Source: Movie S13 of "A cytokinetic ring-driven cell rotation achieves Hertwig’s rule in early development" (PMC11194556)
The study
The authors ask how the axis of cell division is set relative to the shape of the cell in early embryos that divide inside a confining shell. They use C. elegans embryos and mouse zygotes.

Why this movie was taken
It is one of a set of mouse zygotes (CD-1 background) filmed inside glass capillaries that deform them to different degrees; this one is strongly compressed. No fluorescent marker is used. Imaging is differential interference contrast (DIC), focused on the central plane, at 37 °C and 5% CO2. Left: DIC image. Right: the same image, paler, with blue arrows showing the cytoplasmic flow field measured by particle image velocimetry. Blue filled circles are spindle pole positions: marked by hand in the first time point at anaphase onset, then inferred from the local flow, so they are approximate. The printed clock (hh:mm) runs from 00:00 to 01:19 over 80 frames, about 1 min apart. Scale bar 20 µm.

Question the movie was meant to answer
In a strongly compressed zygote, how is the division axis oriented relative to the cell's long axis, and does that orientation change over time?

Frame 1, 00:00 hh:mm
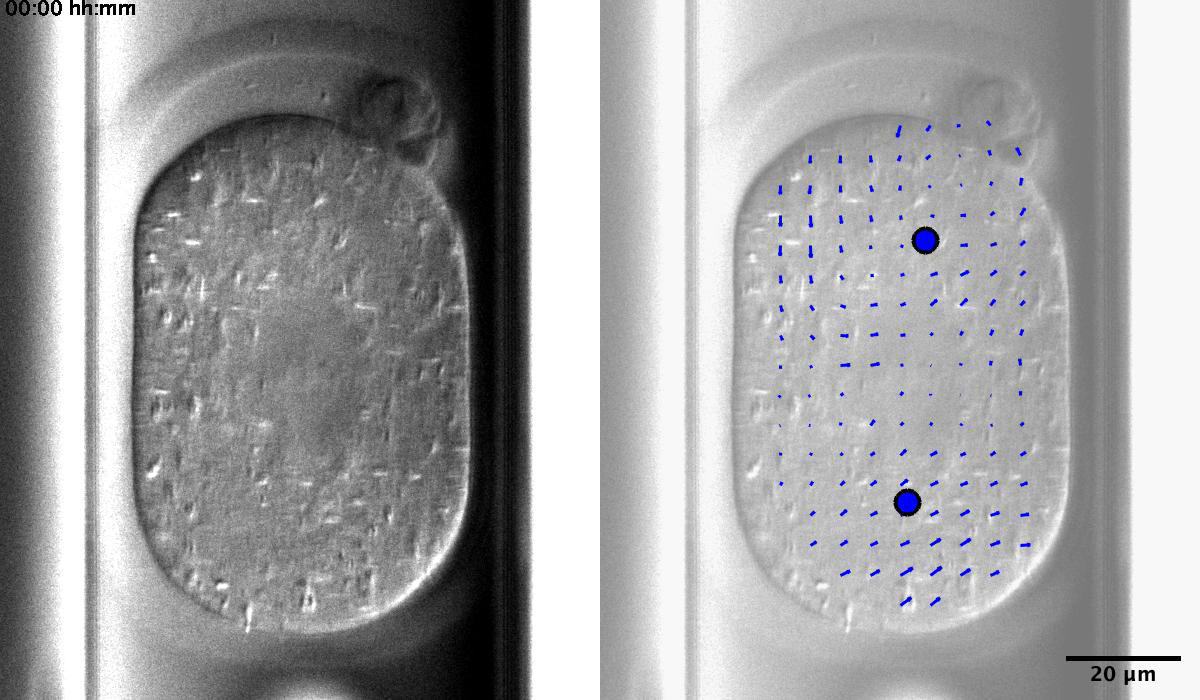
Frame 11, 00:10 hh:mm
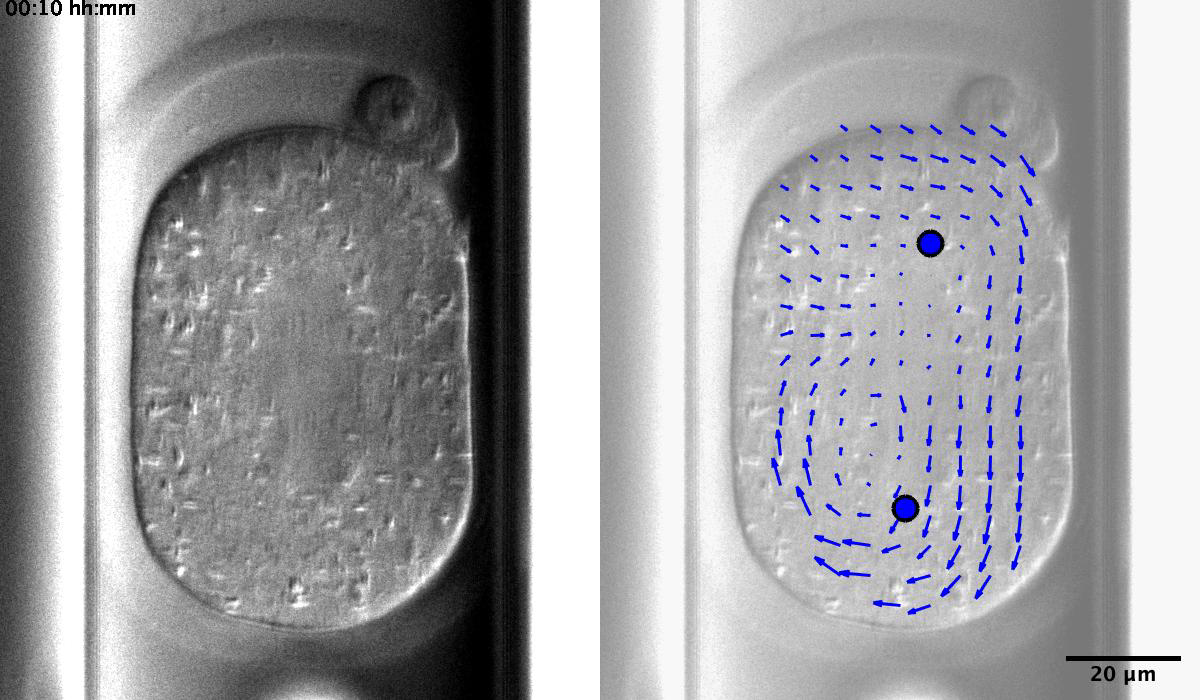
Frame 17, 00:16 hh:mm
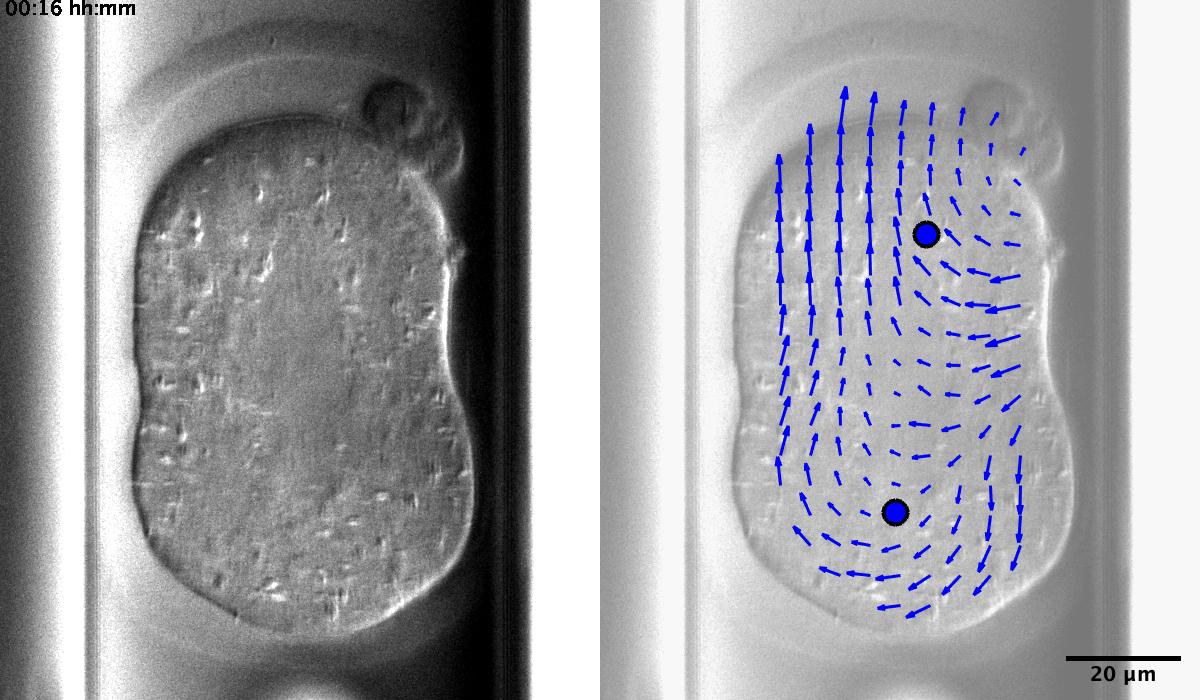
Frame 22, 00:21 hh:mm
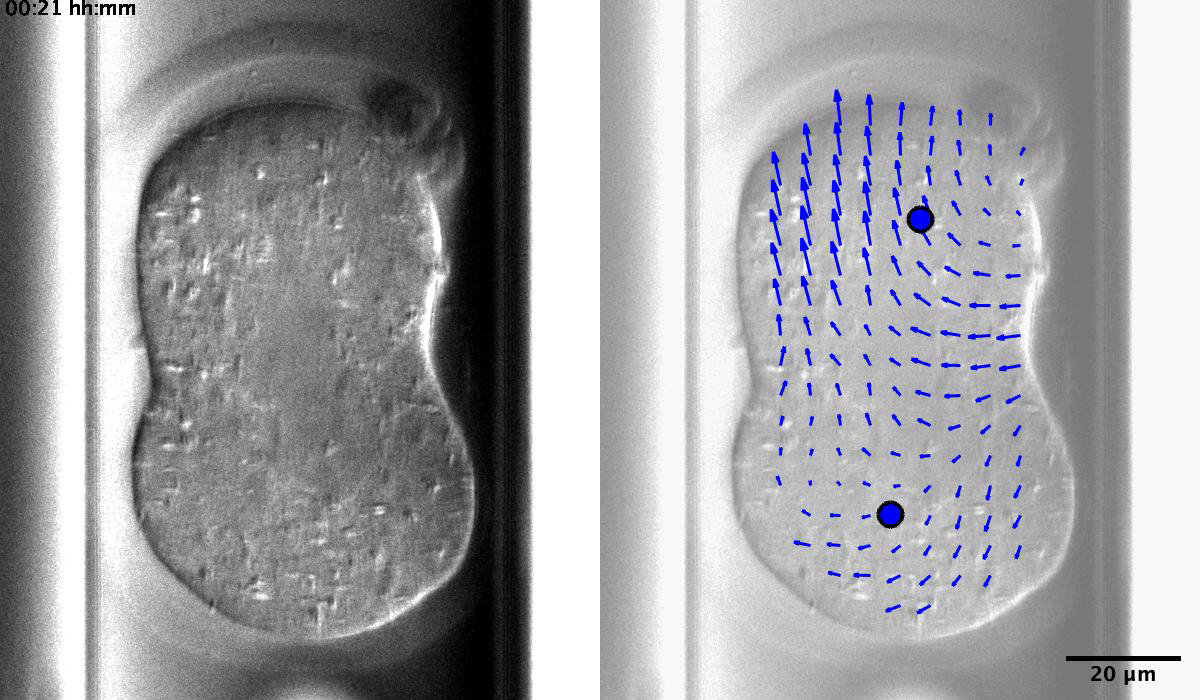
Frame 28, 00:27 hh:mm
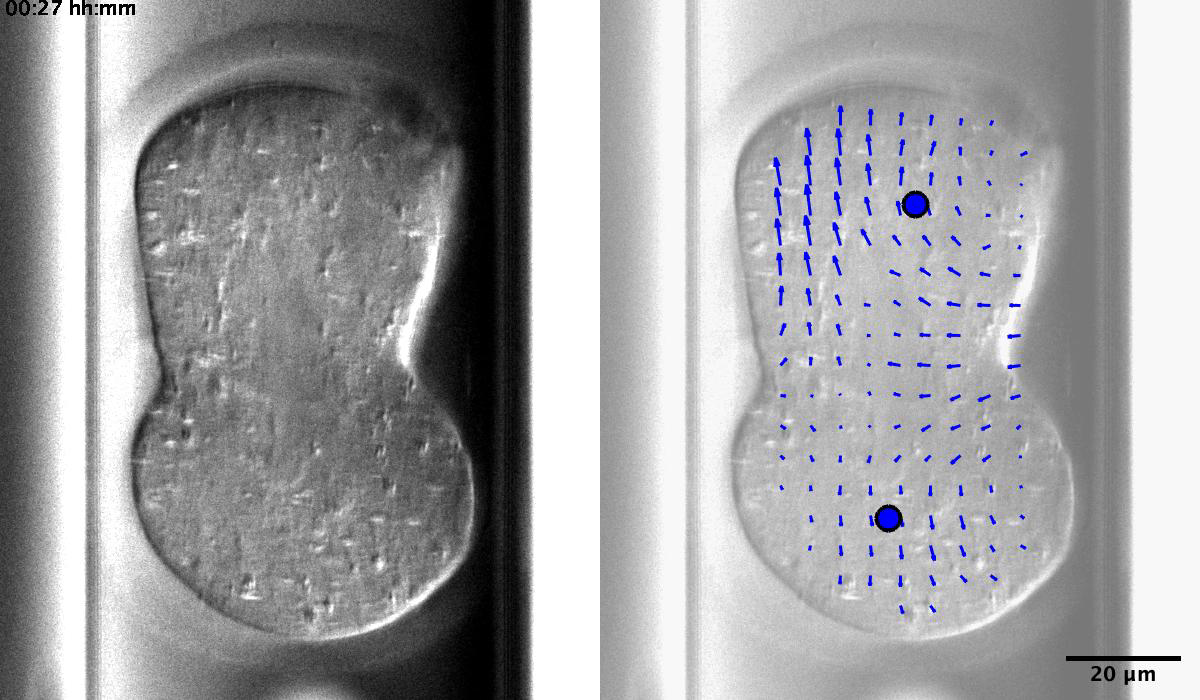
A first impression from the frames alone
Single coherent circulation starts minutes before any furrow, then breaks up as one flank indents. Seen: the flow field is nearly still until about 00:06. By 00:09-00:10 it forms one loop: past the polar-body end, down the polar-body flank, across the far end and up the other flank, with a quiet centre. At 00:13-00:15 the loop opens, flow at the polar-body end runs poleward, and the polar-body flank, which carried the descending stream, furrows first. Inference: a one-vortex pattern is not what two symmetric spindle poles or a symmetric ring would produce. It suggests cortical rotation, or a cortex contracting on one side before the furrow appears, and it may forecast which flank leads. Slow turning of the whole cell inside its shell is the main alternative. The background mentions spindle alignment but not a pre-furrow rotation in mouse.

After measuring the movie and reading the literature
Squeezed mouse egg starts turning before it furrows
In one strongly squeezed mouse zygote the cytoplasm and cell surface begin to circulate in one direction about 4-5 minutes before the first furrow is visible; the cause is untested, and none of the three other mouse movies clearly shows the same loop.

The tests that would decide the cause, a myosin reporter, mild inhibition and further strongly compressed zygotes, cannot be run on these files. What follows is one zygote, and none of the three other mouse movies repeats it clearly.

After anaphase onset this zygote is almost still for six minutes. From about minute 6-7 its contents circulate clockwise. Remeasuring flow from the untouched DIC panel gives the same loop as the authors' arrows. Rotation climbs from no consistent value to 0.78 deg/min at frame 12, and 85-100% of peripheral vectors run clockwise in frames 7-13. Capillary and zona stay put while the polar body reverses and travels with the cell surface. The right flank first leaves its resting line at about frame 12 and the left at frames 15-16, so the loop precedes the visible furrow by about 4-5 minutes. The observation is confirmed.

Cortical rotation and turning of the cell in its shell are not exclusive. A rigid turn explains about half of the flow while the loop is clearest; the rest is shear, then elongation. Convergence, expected of a symmetric ring, is weak and limited to the left flank.

When both notches appear, the right one sits about 12.5 um nearer the polar-body end, a tilt of 12.6 deg that falls below 1 deg by frame 36. This suggests a ring formed off square whose tension turns the cell early. Three measurements speak against that. The notch line turns about 6.5 deg in frames 16-24, while the cytoplasm turns about 2.8. Nearly all levelling is in the left notch. The approximate poles first turn away from the axis, then turn opposite to the furrow. Unequal contraction of the flanks is almost as likely, since the right furrow is earlier and about twice as deep. I give these 0.45 and 0.4.

In the other movies S12 rotates weakly before furrowing, S11 unsteadily in the opposite sense, S14 not at all. That the loop forecasts the leading flank rests on one embryo, and S12 does not follow it.

The source paper plots this field for this embryo at 10 min (Fig. S8C). Its supplement cites it as pre-ingression flow from an already formed ring but calls it convergent. Flow anticipating the first indent, vortices and rotation in the zona are known in uncompressed mouse zygotes, and load-induced rotational flow in worm embryos. What remains is modest: in one supposedly aligned zygote the pre-furrow flow is a single vortex, followed by a tilted furrow that levels.

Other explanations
1. Unequal cortical contraction between the flanks, giving a one-sided vortex without ring-tilt torque: about 0.4. For: the right furrow is 3-4 min earlier and about twice as deep, flow is sheared, only the left flank converges, and the notch line turns more than the cytoplasm. Against: polar body and surface travel together inside the zona and both flanks stream in opposite directions by frame 12.

2. Incidental turning or rolling of the cell in the zona, unrelated to the ring: about 0.1. For: such motions are known in mouse zygotes. Against: it starts in late anaphase and runs into furrowing.

3. Chiral cortical torque: about 0.04. Against: the sense differs between movies.

4. Stage drift, focus change or PIV artefact: below 0.01.

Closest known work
PMC11194556 (source; opened). Nearest of all. Same: the pre-furrow flow of this very embryo is plotted and mentioned; ring-driven whole-cell rotation is its subject. Differs: flow called convergent, zygote called aligned.

PMC8713988 (opened). Uncompressed mouse zygotes by PIV: local inflow anticipates the first indent, vortices form as it progresses, indents are unequal in time, and the cell rotates in a static zona from cytokinesis on. Same: flow forecasts an indent. Differs: paired vortices, not one pre-furrow loop; no capillary.

PMC6803361 (passages opened). Compressed one-cell worm embryos gain rotational cortical flow and more asymmetric furrowing. Same: load, rotation, lopsided furrow. Differs: species and axis of rotation (orthogonal to longitudinal flow).

Left as new: only the description, in 1 zygote, that pre-furrow flow is a single vortex and that the furrow then starts about 12 deg tilted.

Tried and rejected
Overlay artefact, duplicate frames and stage drift: rejected. Pure rigid rotation: rejected, at most about 53% of variance. Shared handedness and a loop in every movie: rejected, 0 of 3. 'The descending flank furrows first' holds in 1 zygote; in S12 the lower-left flank, whose stream runs upward, flattens first. Tilt levelling as proof of whole-cell turning: weakened, since the notch line turns about twice as far as the cytoplasm.

Measurement failures: radial outline tracking failed at low-contrast angles and its S11 outline was misplaced, so S11 was rerun with a corrected mask. The first notch tracer crashed and was replaced. Left-edge values before frame 15 in a check reflect corner rounding, so tilts printed for frames 11-14 were discarded; frame 15 (-6.9 deg) is probably contaminated too.

Not run and not possible here: myosin imaging or inhibition, and more strongly compressed zygotes.

